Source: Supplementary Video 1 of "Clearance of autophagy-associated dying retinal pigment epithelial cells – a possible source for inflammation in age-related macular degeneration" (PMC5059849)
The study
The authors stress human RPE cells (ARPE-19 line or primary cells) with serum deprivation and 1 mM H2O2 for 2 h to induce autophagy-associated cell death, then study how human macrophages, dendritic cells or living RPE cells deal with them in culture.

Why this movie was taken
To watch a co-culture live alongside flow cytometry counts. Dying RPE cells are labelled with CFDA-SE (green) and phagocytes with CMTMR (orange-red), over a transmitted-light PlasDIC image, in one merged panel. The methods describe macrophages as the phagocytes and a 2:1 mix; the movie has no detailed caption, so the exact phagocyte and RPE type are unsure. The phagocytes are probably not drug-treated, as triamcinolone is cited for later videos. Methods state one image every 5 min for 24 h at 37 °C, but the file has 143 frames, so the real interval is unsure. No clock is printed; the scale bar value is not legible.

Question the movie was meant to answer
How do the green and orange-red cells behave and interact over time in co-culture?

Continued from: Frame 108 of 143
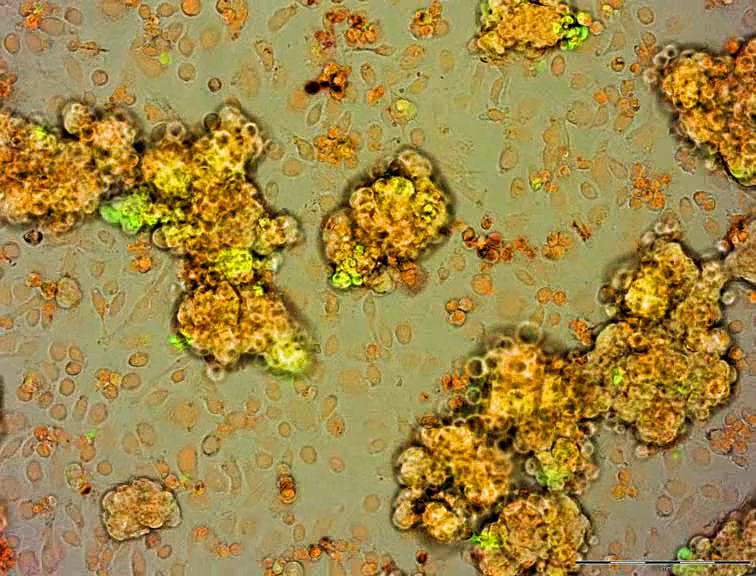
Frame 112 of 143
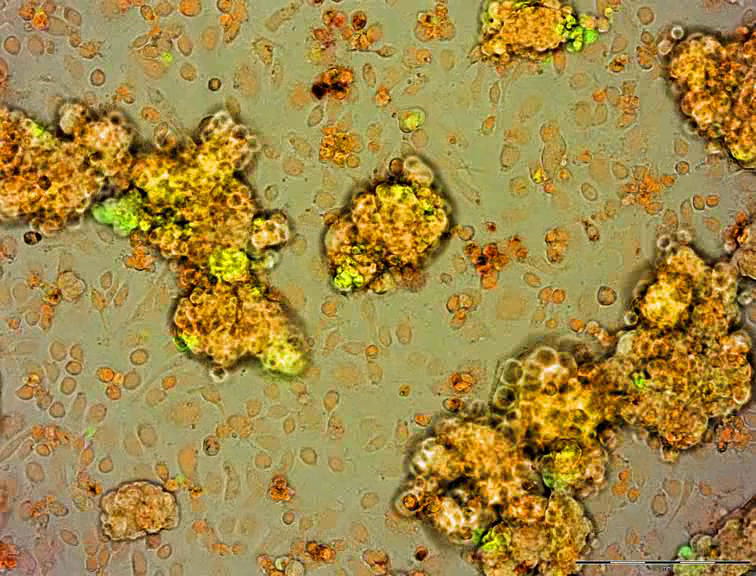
The linked RPE mass now moves as one mechanical unit, in two jumps separated by a pause. The lower clumps and the right-hand aggregate step away from the open gap at the start, hold nearly still, then make a larger step together at the end, roughly a cell diameter, while substrate cells barely move. The bridge neither breaks nor lengthens, so cell-cell adhesion is probably transmitting force across the whole chain. Where the pull originates is unclear; a neighbour beyond the right-hand aggregate may contribute.

A small CMTMR group at the trailing edge stays behind, as does a rounded cell beside the right-hand aggregate's upper lobe, again arguing against phagocytes towing the mass. The clear spheres travel with the lower central clump and become more distinct, so they are probably attached blebs or swollen cells rather than loose debris, although the sharper late outlines may partly be focus.

The upper central clump remains compact, with its CFDA-SE-bright cells retained. The CMTMR row beside it regathers into a tight knot, fitting mutual adhesion more than pursuit. No new uptake is visible.

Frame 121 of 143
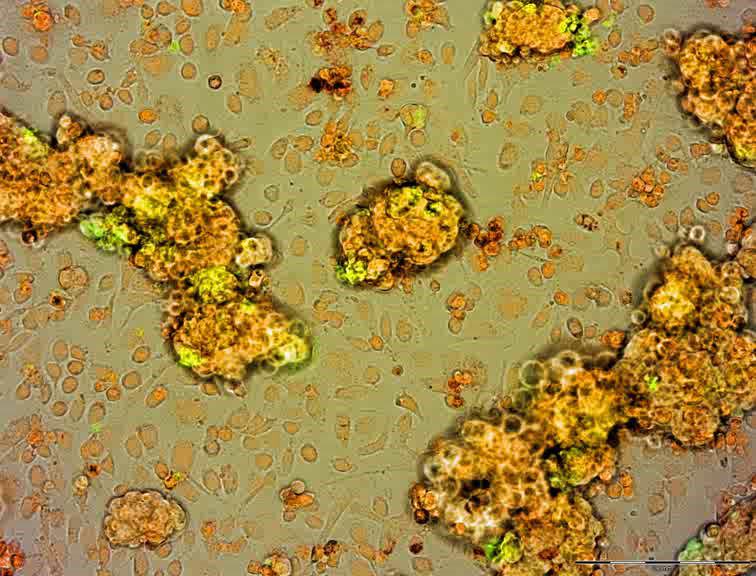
The left-hand chain now moves as a connected body rather than folding. In the last step its upper arm, pale side lobe, narrow CFDA-SE-bright waist and lower lobe all drop by a similar distance, close to one cell diameter, while its outer tip moves mainly sideways. A weak hold giving way and letting the chain turn would fit, since its joints carry the motion without breaking; the joint with the neighbouring aggregate narrows but holds. A small CMTMR group at its lower edge disappears beneath it, more likely covered than incorporated.

The upper central clump shifts early until its flank touches the CMTMR knot, and the contact persists. The clump does most of the moving, so RPE mechanics again create the encounter, although the knot loosens into a row and could be gripping the edge.

The lower linked mass creeps onward, clear spheres now standing out across much of it; wider blebbing or swelling is plausible, but so is altered height. Above the upper central clump, the isolated double-labelled cell keeps a CFDA-SE part and a CMTMR part side by side within one outline, and the CMTMR part takes up more of it by the end. That fits uptake with digestion or dye loss, though two closely joined cells are not excluded.

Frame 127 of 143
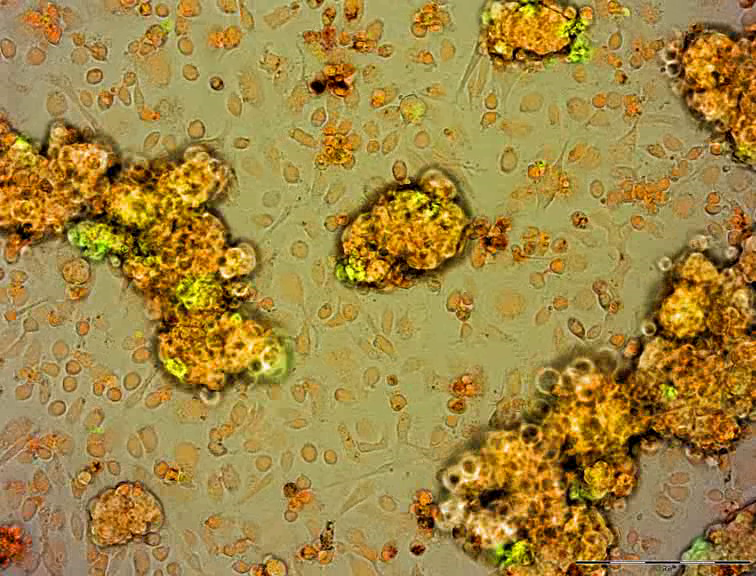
RPE aggregates on opposite sides of the field shift away from the central gap, while most substrate cells hardly move, so stage drift cannot explain it. Most of the movement comes in the last two steps. The lower lobe of the left-hand chain swings outward, then partly swings back while its joints hold. As it swings out, a small pale group below the chain slides the same way; as it swings back, the lower linked mass jumps onward as a unit, again leaving CMTMR cells at its trailing edge. The rebound could come from an elastic, weakly anchored lobe, but unconnected aggregates moving in the same steps also suggests a shared push, such as medium flow, on bodies resting loosely above the attached phagocytes. Internal tension alone is therefore not established here.

The upper central clump becomes smoother and more continuous as its remaining lobe is absorbed, fitting cohesion, and it keeps contact with the CMTMR group at its flank.

The CFDA-SE-bright tip of the left chain ends hazy among clear spheres; swelling or leakage is possible, but so is lifting. No CFDA-SE visibly passes from the chain into neighbouring phagocytes.

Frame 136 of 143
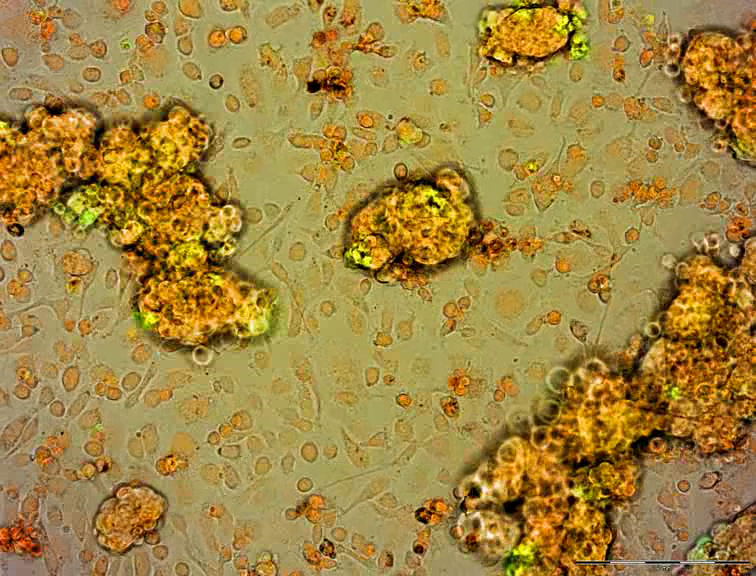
The left-hand RPE chain moves in a jump rather than by steady creep. It holds nearly still for most of the interval, then in the last step shifts almost as one body by more than two cell diameters, with its upper arm, tip and lower lobe travelling similar distances. Neighbouring substrate cells and the lower linked mass stay put, and the joints hold. A weak anchorage giving way would fit this stop-and-go behaviour, as would a pull from beyond the field. The CFDA-SE-bright waist above the lower lobe narrows and is partly hidden, probably by tilting or folding rather than dye loss. A clear sphere under the lobe travels with it, so it is attached, as expected for a bleb or swollen cell. The chain's tip keeps its CFDA-SE, arguing against the rapid leakage I raised.

The lower linked mass creeps onward slowly earlier in the interval. The upper central clump's lower edge draws up, revealing CMTMR cells beneath it that were probably covered before, while its flank stays against the CMTMR group. Contact at this clump persists without visible engulfment.

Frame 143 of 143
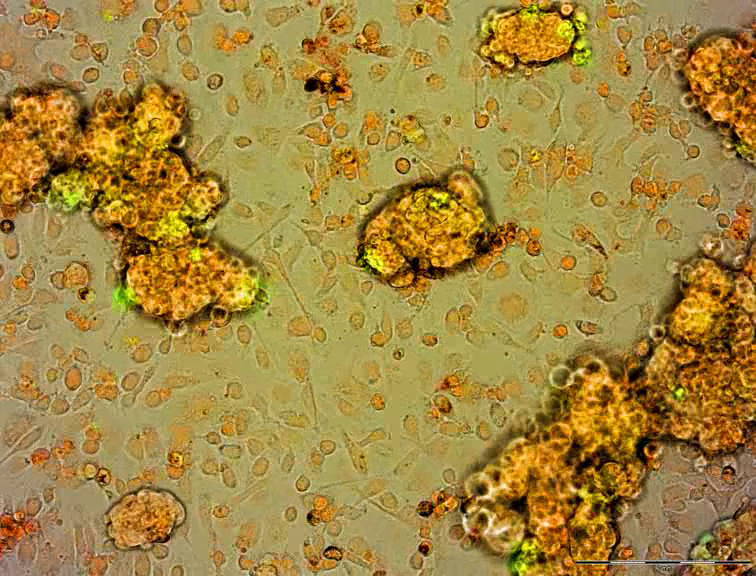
The RPE aggregates are still moving at the end, with no sign of being cleared. The left-hand chain keeps withdrawing from the central gap: its upper arm and lower lobe step together at the start, creep, then step again in the later part, so the whole chain advances in pulses. The bright CFDA-SE waist opens to view again, supporting folding or tilting rather than dye loss.

The upper central clump moves the opposite way, mostly in the second half, toward the CMTMR group at its flank, leaving behind a rounded cell that had touched its upper edge. The group hardly moves and ends more compact against the clump. Here phagocytes could be pulling, unlike the earlier trailing cells, but loose anchorage and the clump's own tension would do the same.

The isolated double-labelled cell above the clump now carries mainly CMTMR, its CFDA-SE having weakened, which fits digestion of captured material but also bleaching or leakage. Elsewhere CFDA-SE remains concentrated in the aggregates. The movie therefore shows prolonged, shifting contact, driven mostly by aggregate movement, with one or two small uptake candidates; a complete engulfment is not resolved, and uptake hidden inside clumps cannot be excluded.

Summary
Starved, peroxide-stressed RPE cells bind one another in CFDA-SE-labelled aggregates, while CMTMR-labelled phagocytes settle mainly between them. The same treatment detaches stem-cell-derived RPE and makes dead-cell aggregates (PMC6412543). Times are uncertain: 5 min per frame gives 11.8 h in all, but 10 min per frame would fill the stated 24 h. By frame 17, thin cell bridges part; by frame 39, much of the loose network has become compact clumps. Adhesion and actomyosin tension probably drive this, with settling and phagocyte traction possibly contributing. Clumps then pivot and make temporary contacts: the upper central clump reaches a CMTMR cluster by frame 63, leaves it for a pale rosette by frame 77, and incorporates or covers that rosette by frame 108. Lower clumps join into one mass around frames 94-108. Later movement is often in jumps (frames 98-100, 108-112, 126-127, 135-136). Meanwhile, substrate cells flatten, and many are elongated by frame 143. Large aggregates persist to the end.

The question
The movie answers partly. RPE cells compact and move as groups (frames 1, 39, 108), whereas phagocytes stay dispersed, form small clusters and spread (frames 77, 143). Contacts are common but changeable, and aggregate movement creates many of them (frames 63-88). Away from the clumps there are a few uptake candidates: a CFDA-SE fragment paired with a CMTMR cell from frame 12, a CFDA-SE body moulded around a rounded CMTMR cell (frames 48-54), and a cell with both dyes inside one outline (frames 94-143). None shows a complete engulfment. The CMTMR share rises in all aggregates, but it also rises in empty background, so it cannot be read as phagocyte entry. In similar co-cultures, flow cytometry scored about half of macrophages as having taken up dying RPE material after 8 h (PMC6412543). Intact aggregates here therefore argue against bulk clearance, not against small-scale or hidden uptake.

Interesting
1. Aggregates jump while substrate cells stay put; the left-hand chain moves more than two cell diameters in one frame interval (frames 135-136). Unconnected aggregates sometimes move in the same step (frames 98-99, 126-127), so medium flow on loosely resting clumps competes with stored tension. Movement is certain; its source is not. Test with beads in the medium as flow tracers, myosin inhibition, viability dyes, and RPE aggregates without phagocytes.

2. Above the upper central clump, a CFDA-SE-labelled cell is touched by a CMTMR-containing body that leaves again (frames 28-47). A later contact ends with both dyes inside one outline, and CFDA-SE then weakens (frames 94-143). This may be uptake after a failed first contact; because the outlined cell also carries diffuse CFDA-SE, an RPE cell could be the eater. Confidence is low to moderate. Test with confocal stacks, a phagocyte membrane marker, and a pH-sensitive cargo dye with uptake blocked by cytochalasin D.

3. Clear spheres appear at aggregate edges and later travel with them (frames 39, 108-143). They could be blebs or swollen cells, suggesting lytic death that might promote inflammation. Attachment is fairly likely; identity is uncertain because focus changes. Test with membrane dye, propidium iodide and LDH release, plus inhibitors of necroptosis or autophagy.

